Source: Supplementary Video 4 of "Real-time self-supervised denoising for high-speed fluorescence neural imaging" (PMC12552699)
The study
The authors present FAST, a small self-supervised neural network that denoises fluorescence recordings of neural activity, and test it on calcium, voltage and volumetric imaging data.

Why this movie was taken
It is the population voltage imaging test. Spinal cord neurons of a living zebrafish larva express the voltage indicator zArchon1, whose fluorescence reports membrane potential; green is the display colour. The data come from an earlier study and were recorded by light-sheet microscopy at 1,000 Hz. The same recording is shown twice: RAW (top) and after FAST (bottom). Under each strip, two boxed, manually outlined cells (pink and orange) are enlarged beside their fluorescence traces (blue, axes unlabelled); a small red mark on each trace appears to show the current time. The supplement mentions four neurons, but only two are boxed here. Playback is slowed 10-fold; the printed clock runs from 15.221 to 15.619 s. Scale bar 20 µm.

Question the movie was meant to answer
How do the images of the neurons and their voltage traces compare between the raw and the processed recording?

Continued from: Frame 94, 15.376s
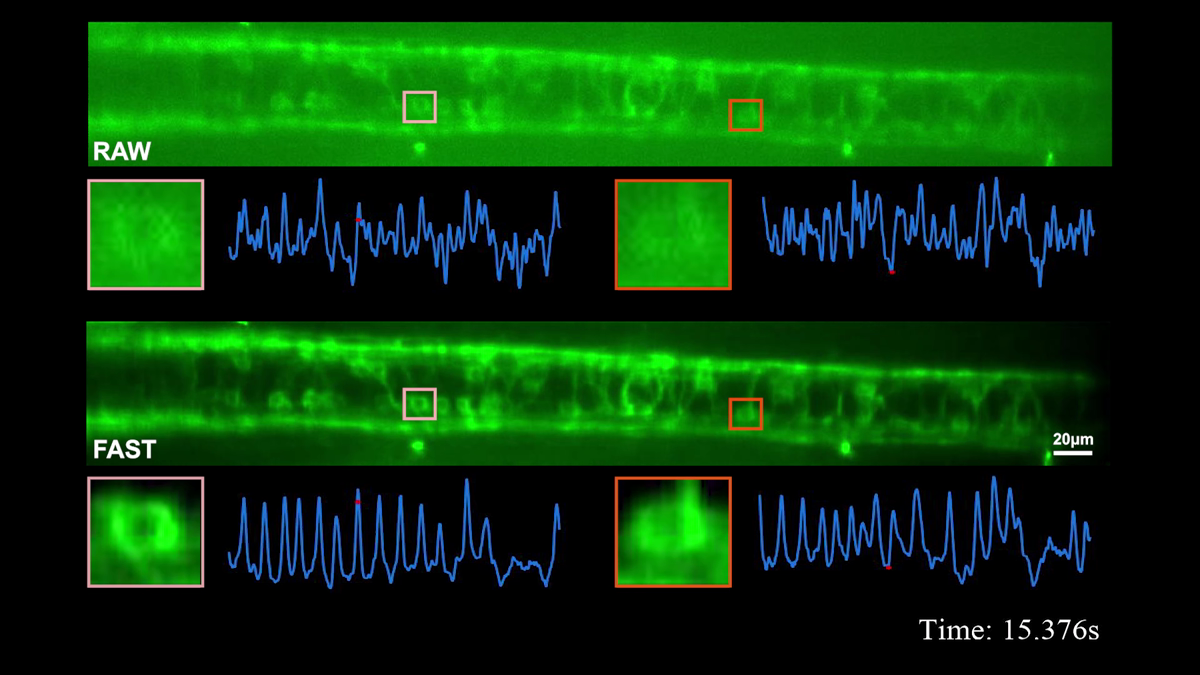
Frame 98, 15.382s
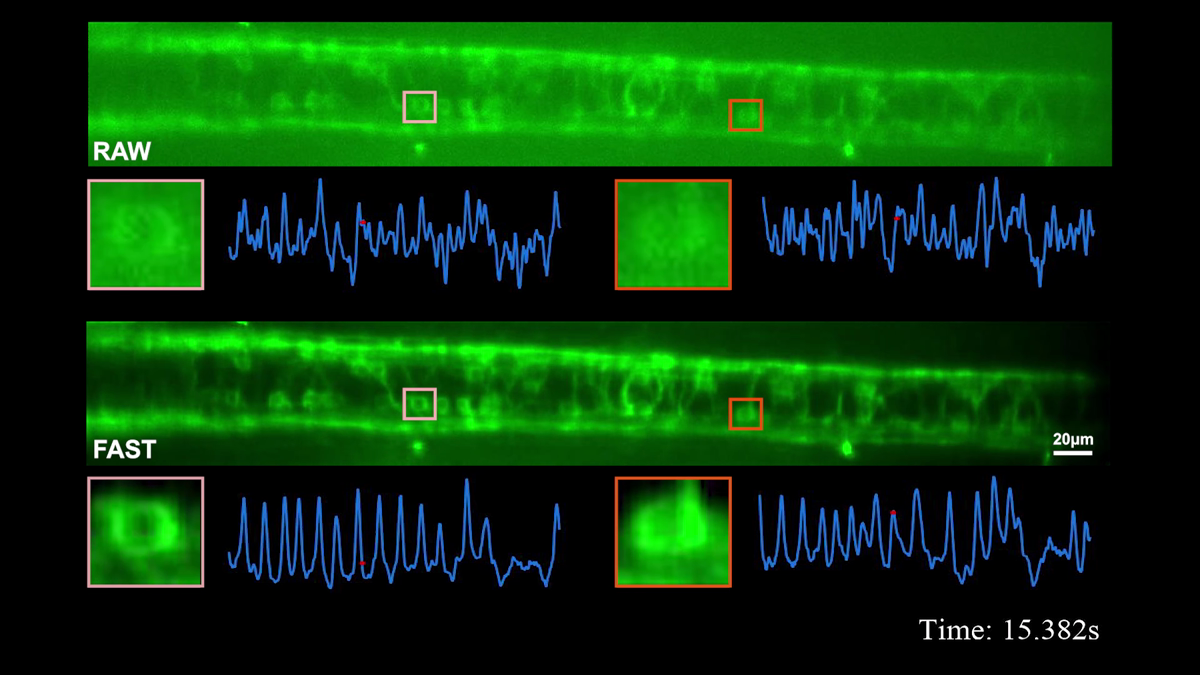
The two neurons exchange states within about 5 ms: the pink-boxed cell repolarises while the orange-boxed one depolarises. In FAST, pink peaks near 15.377 s, falls fastest between about 15.379 and 15.381 s and is almost in its trough by 15.382 s, its membrane ring dimming. Orange starts to rise after 15.377 s and peaks at about 15.382 s, its soma brightening, some 20 ms after its previous peak.

The lag is now about 5 ms, between the earlier 2 and 10 ms, so conduction delay alone is a poor explanation. Pink's tallest peak is also followed by an orange peak smaller than its last full one. If excitation did strengthen, it probably did not strengthen equally in both cells; cell-specific inputs, perhaps including inhibition, could set each peak's size.

RAW strongly supports orange's rise from its deep trough. The RAW pink trace falls only partway, but the RAW image of the pink cell as a whole has already dimmed most of the way from its peak, so the fast repolarisation does not rest on denoising alone.

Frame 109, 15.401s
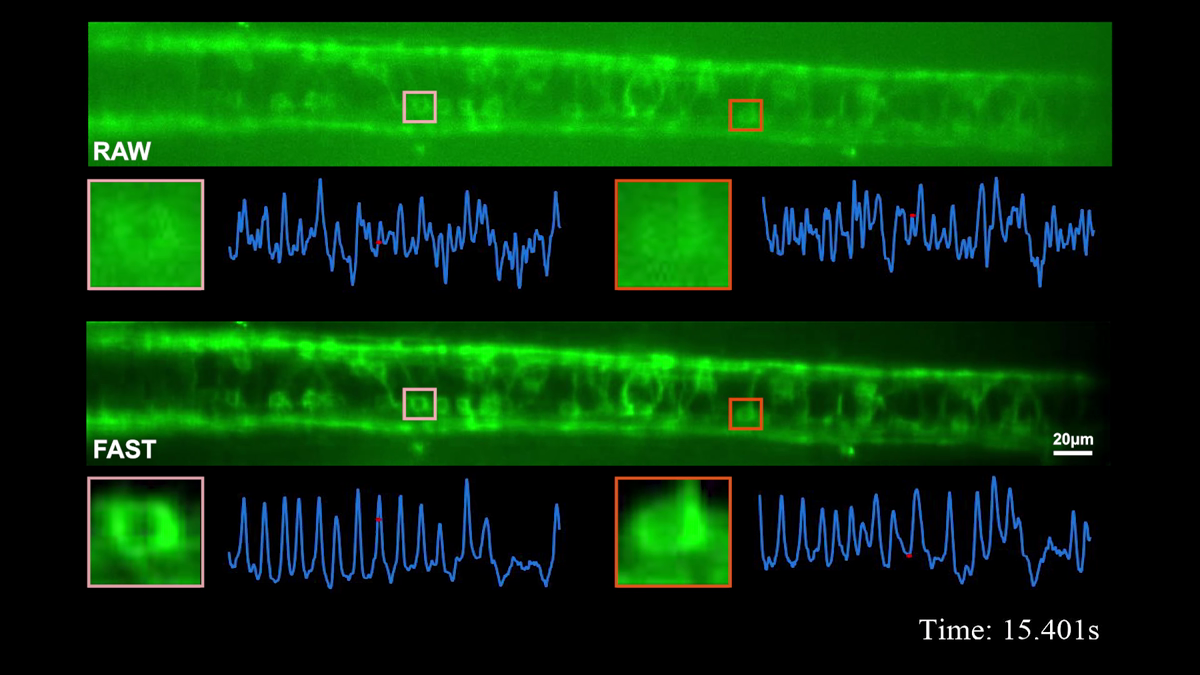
The orange-boxed neuron repolarises more slowly than in any earlier cycle, while the pink-boxed one rests and then fires its next steep depolarisation. In FAST, orange is only about halfway down by 15.389 s and then drifts to a shallow trough by 15.401 s as its soma dims. Pink stays low until about 15.394 s, then climbs close to its eighth peak, again about 25 ms after its last.

A decelerating fall with a shallow end would suit lingering excitation or passive membrane decay, with less inhibition or potassium current than in the fast falls. The RAW trace holds orange high until about 15.391 s, and the RAW image of the cell dims gradually through the interval, so the slow fall is well supported. Pink's RAW rise is small.

The patch near pink dims along with another spot about 220 µm away outside the cord, in both recordings, while the cord itself does not shift. Slow fading over more than a swim cycle fits material leaving the light sheet better than voltage.

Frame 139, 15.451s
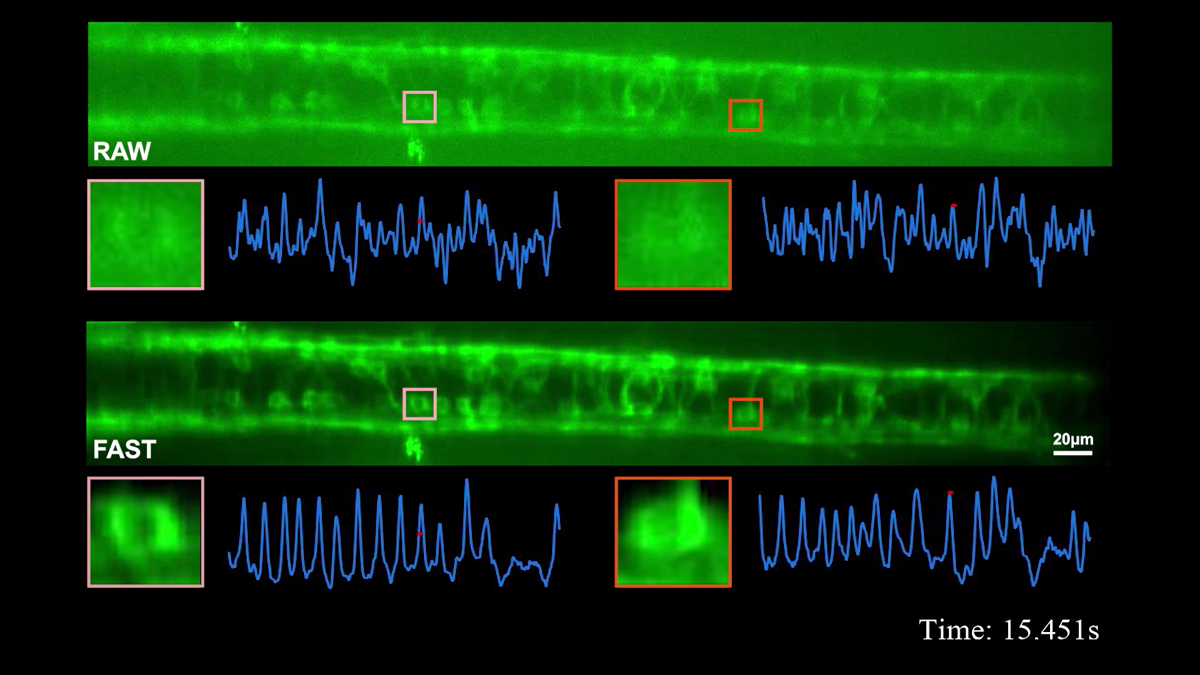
The orange-boxed neuron skips a turn of the rhythm while the pink-boxed one keeps cycling at about 25 ms. In FAST, orange peaks near 15.410 s, is only about halfway down 8 ms later, then stays low until after 15.442 s before depolarising steeply to a full peak near 15.450 s, some 40 ms after the last. Pink peaks near 15.428 s with no orange counterpart and is rising again at 15.451 s, so orange now slightly leads. Orange's drive probably fell below threshold or was cancelled by inhibition for one cycle, which again argues for separate inputs. The large event after the gap could also include rebound.

RAW supports both orange peaks. Its trace is too irregular to show the gap, but the RAW image of the whole cell stays dim and flat from about 15.424 to 15.445 s, so the skipped turn is probably real.

The patch outside the cord near pink flares with a changing grain in both recordings while the distant spot disappears. Independent changes at fixed sites fit local motion, perhaps of blood cells or tissue, better than voltage.

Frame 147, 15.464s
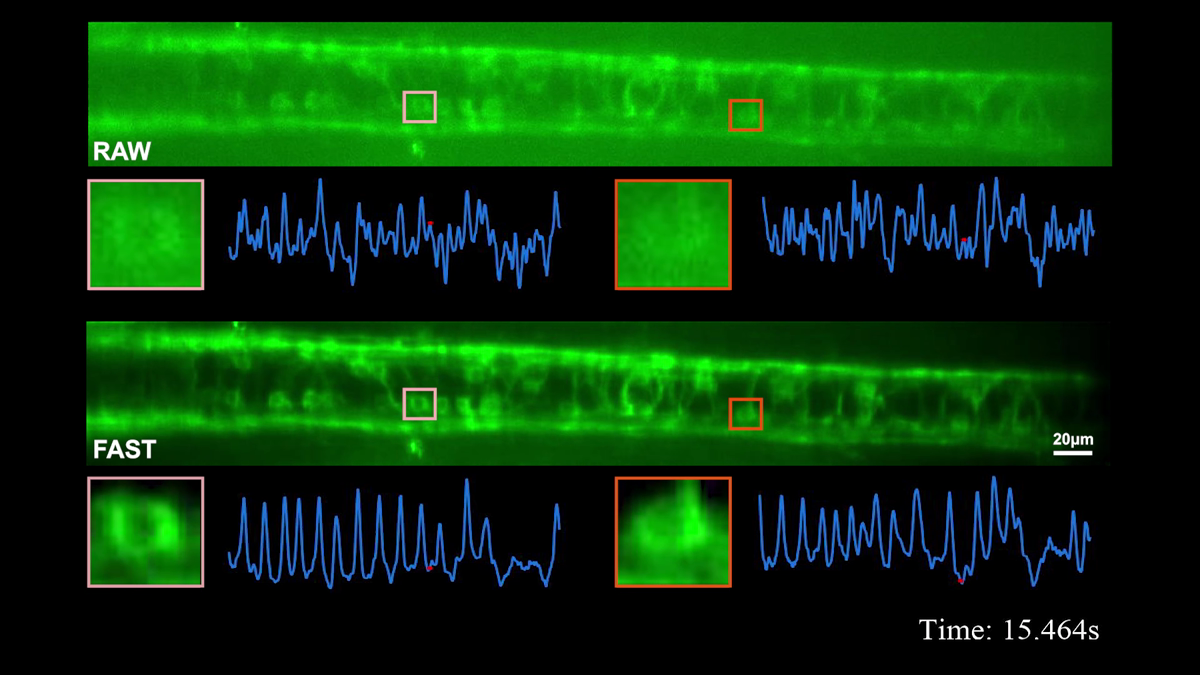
The two neurons now repolarise almost together, ending a turn of the rhythm in which the orange-boxed cell led by about 3 ms. In FAST, pink peaks near 15.453 s, still about 25 ms after its last peak but a little smaller, then drops back to its trough by about 15.460 s. Orange falls most of the way by 15.457 s, then its trace sinks further to its deepest trough so far at 15.464 s.

This fast fall contrasts with orange's two earlier slow ones, so potassium current or inhibition probably adds to the simple loss of excitation. The trough's extra depth is less convincing: the soma itself is no dimmer than in the first troughs of the clip, so the drawn trace has probably had a slowly changing baseline removed. Active hyperpolarisation below rest is therefore not shown.

RAW supports orange's fall. Its pink trace comes only partway down, but the RAW image of the pink cell returns to its resting level.

The patch outside the cord fades steadily in both recordings as the cells cycle, again suggesting motion through the light sheet.

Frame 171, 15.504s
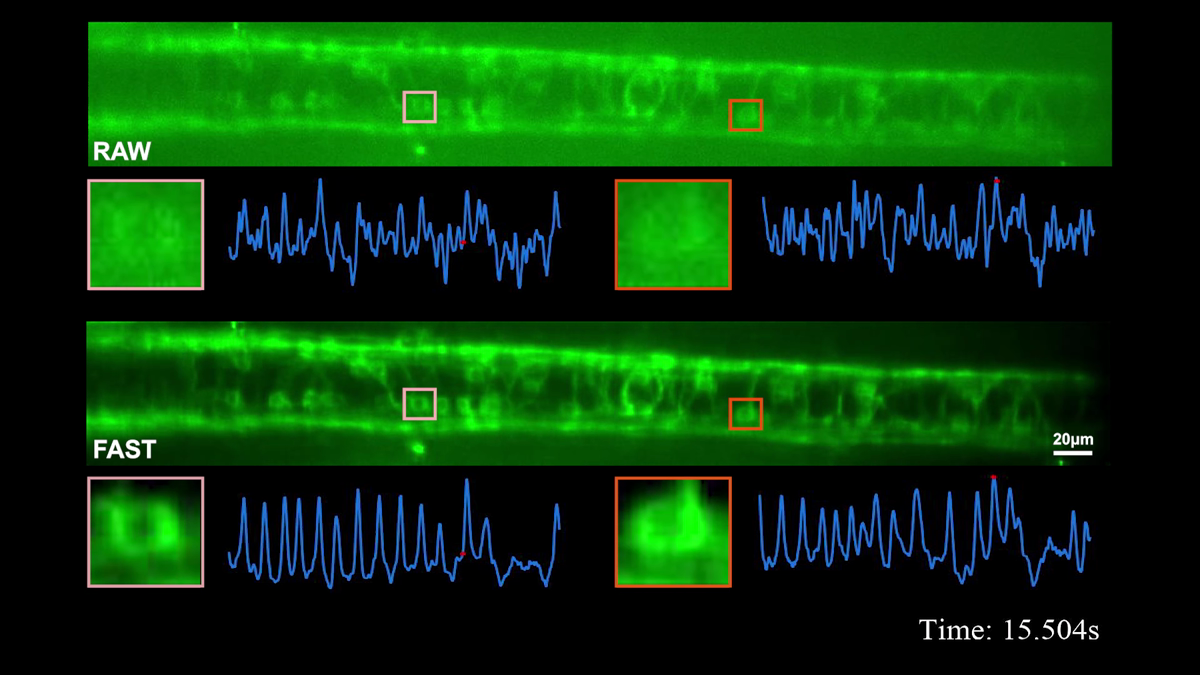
The orange-boxed neuron depolarises twice, the second time to its tallest peak in the FAST trace, while the pink-boxed one fires weakly and then holds a partial depolarisation. In FAST, pink reaches a low peak near 15.475 s and sinks to its trough near 15.492 s, then steps up to a low plateau by 15.497 s and is only starting its steep rise at 15.504 s. Orange peaks near 15.483 s, falls to a shallower trough, and peaks again about 21 ms later with its soma filled in.

Orange's tallest peak follows a shallow trough, so excitation summing on a raised baseline would fit. But the RAW trace drops to a deep trough near 15.492 s, which leaves rebound possible. Pink's plateau is probably synaptic excitation that is slow to recruit a larger response.

RAW supports both orange peaks and pink's small event between dips. It also draws a second pink peak near 15.487 s that FAST lacks, and the RAW image of the whole cell does not show it either, so noise is the likelier source.

The patch outside the cord becomes compact and a distant spot reappears, again favouring moving material.

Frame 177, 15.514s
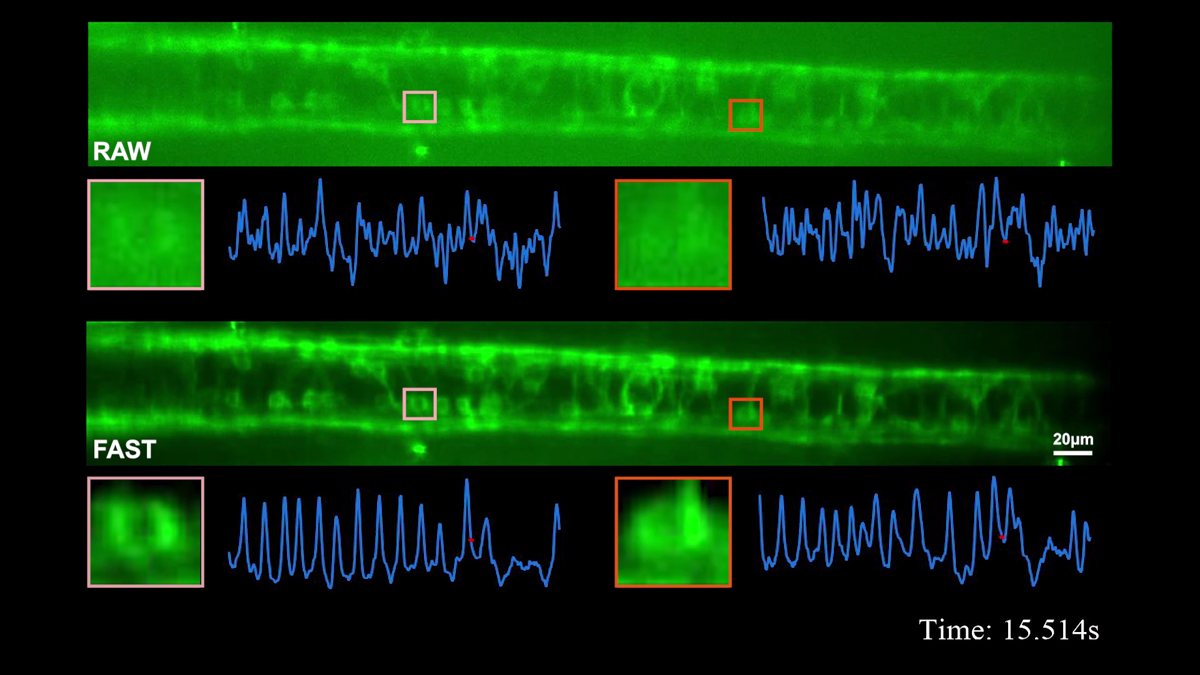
Both neurons are excited at nearly the same time, then only partly repolarise. In FAST, pink climbs steeply from its low plateau to the tallest peak in its trace near 15.509 s, about 33 ms after its weak one, with its membrane ring brightening. Orange is already falling from its own tallest peak, so it leads by about 5 ms. By 15.514 s its soma has dimmed, but its trace is only about halfway down and levelling off, while pink has fallen somewhat more than halfway.

Peaks so close together, starting from raised levels, suggest shared excitation whose depolarisation outlasts each peak, and several unboxed neurons also reach their brightest level near 15.50 s. How strong this excitation is remains unsure: pink's ring is no brighter than at several earlier peaks, and orange's soma only matches them, so the record heights in the traces may come from baseline subtraction. The changed order still argues for cell-specific inputs.

RAW supports the timing of both peaks and makes orange's among its largest, but pink has a taller RAW peak earlier.

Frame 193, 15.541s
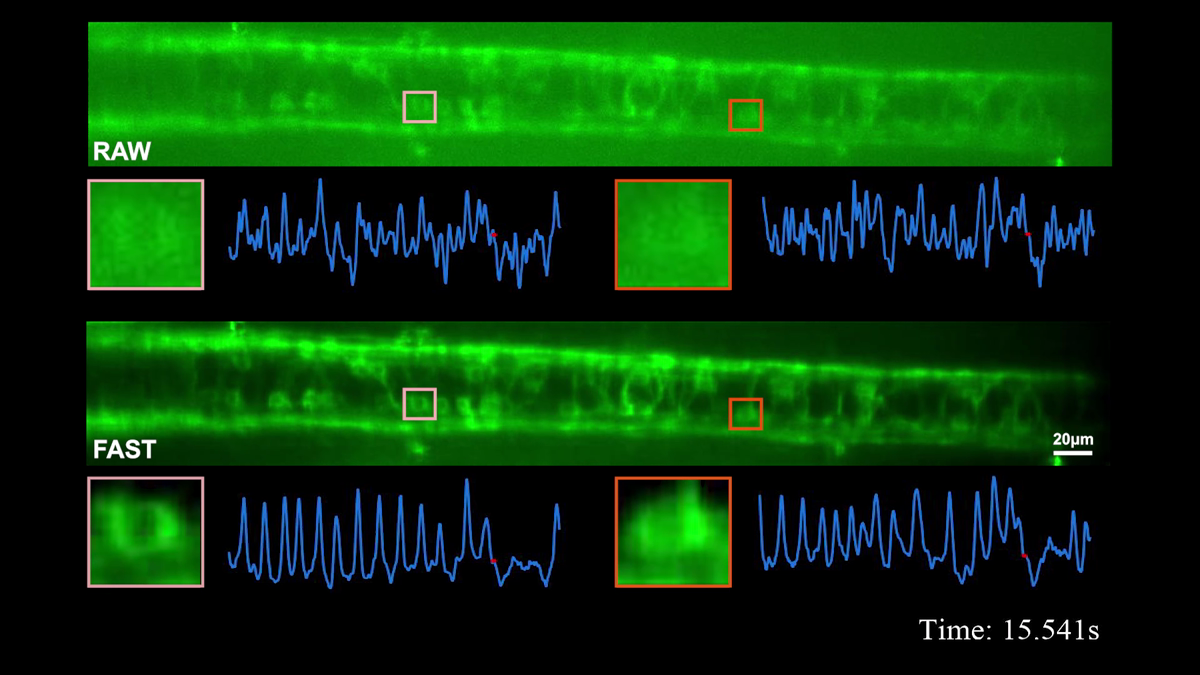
Both neurons fire once more, and then the circuit's excitation drains away across the cord. In FAST, the orange-boxed cell rises from its shallow trough to another tall peak near 15.523 s, only a little below its last, falls to a shoulder near 15.535 s, then drops as its soma dims. The pink-boxed cell rests on a raised baseline until about 15.525 s, peaks near 15.532 s well below its last maximum, and by 15.541 s its trace is back at that baseline.

Pink's ring is by then dimmer than in any earlier trough, and many unboxed cell bodies along the cord dim in the same few milliseconds, in RAW too. The cells are probably losing a sustained depolarisation as well as their peaks, as if shared drive were being withdrawn, which would suit a swim episode ending or pausing. Pink dims the most, so a local change in focus or overlap with its neighbour could add to it.

RAW shows orange's shoulder as a distinct peak, so FAST may understate it. RAW also puts pink high by 15.522 s, while FAST still shows a trough, leaving pink's timing uncertain.

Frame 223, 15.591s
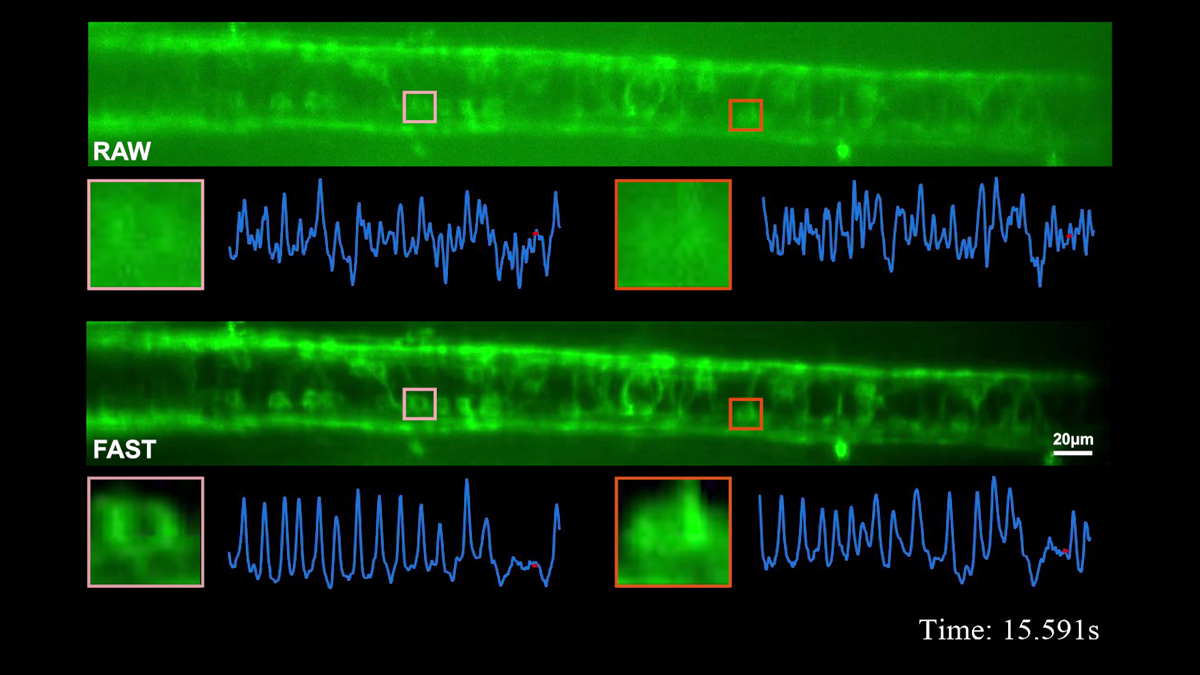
The whole visible population falls quiet for about 50 ms, roughly two of pink's usual cycles, as rhythmic excitation lapses. Not only the pink- and orange-boxed cells but the other labelled cell bodies along the cord stop peaking, and their fluctuations shrink to about a third in both recordings. Their outlines stay visible, since zArchon1 still fluoresces at rest, but settle slightly below their earlier troughs while unlabelled background holds steady. This suggests that activity had been riding on a sustained depolarisation, as it does in tadpole swim interneurons (PMC6303192), and that this was withdrawn.

The drawn FAST traces show deep troughs near 15.550 s and then a slow climb to low plateaus. Pink's own image stays flat after it dims, so its climb probably comes from baseline subtraction; orange does brighten slightly, in RAW too. An after-hyperpolarisation is therefore possible for orange but not shown for pink.

The RAW traces add a pink dip and an orange peak near 15.572 s, but neither whole cell changes in the RAW image, so both are probably noise.

A spot outside the cord, some 50 µm from orange, brightens in both recordings while the cells stay quiet, again favouring motion over shared voltage.

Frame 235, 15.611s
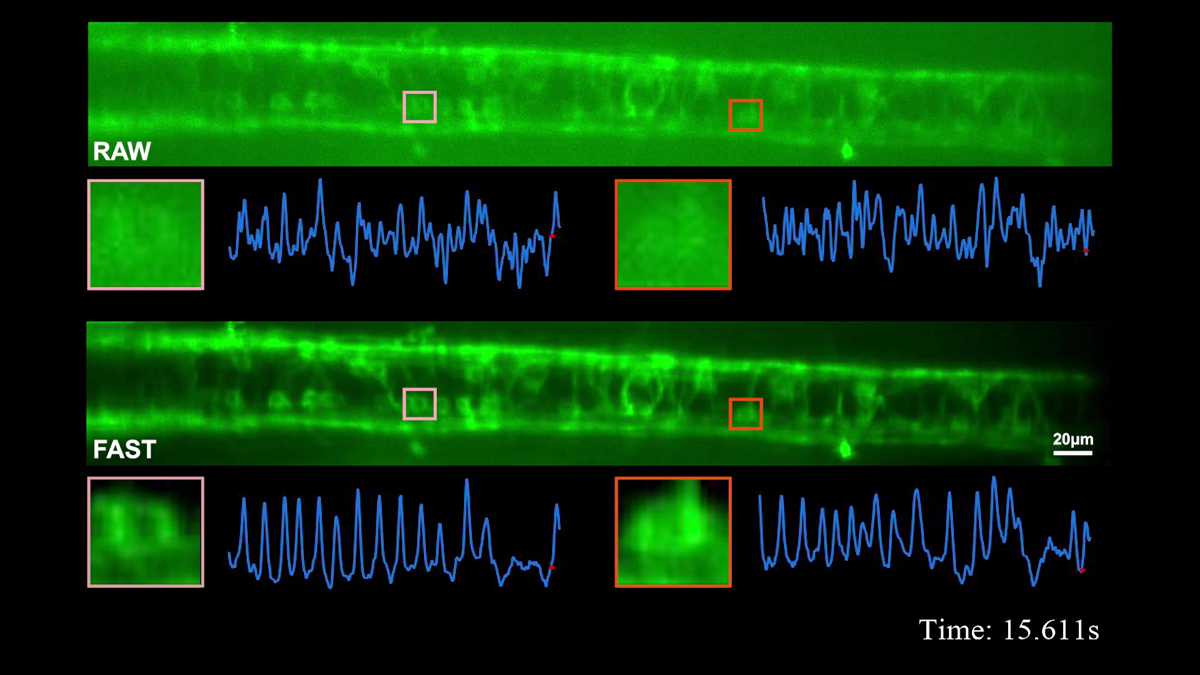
Rhythmic activity returns along the cord, and the orange-boxed neuron is among the cells that restart it. In FAST, orange climbs to a moderate peak near 15.600 s, its soma filling in, then drops to a trough by about 15.607 s. Several unboxed neurons fire their first peaks between about 15.594 and 15.611 s, not all together. The pink-boxed cell stays at its resting level and is only beginning to brighten by 15.611 s.

A staggered restart after a shared silence suggests that common drive returns and reaches cells at different phases, as it would in a swim circuit. The drawn pink traces dip near 15.603 s, which could be read as inhibition, but the cell itself does not dim in FAST or RAW. Subtracting a moving baseline would make such a dip just before a rise, so inhibition is not shown.

The RAW trace keeps orange high until about 15.608 s, but the RAW image of the whole cell has repolarised by then, agreeing with FAST.

The spot outside the cord drifts about 2 µm along it in 20 ms in both recordings while the cord stays still, directly supporting local motion, perhaps of a blood cell.

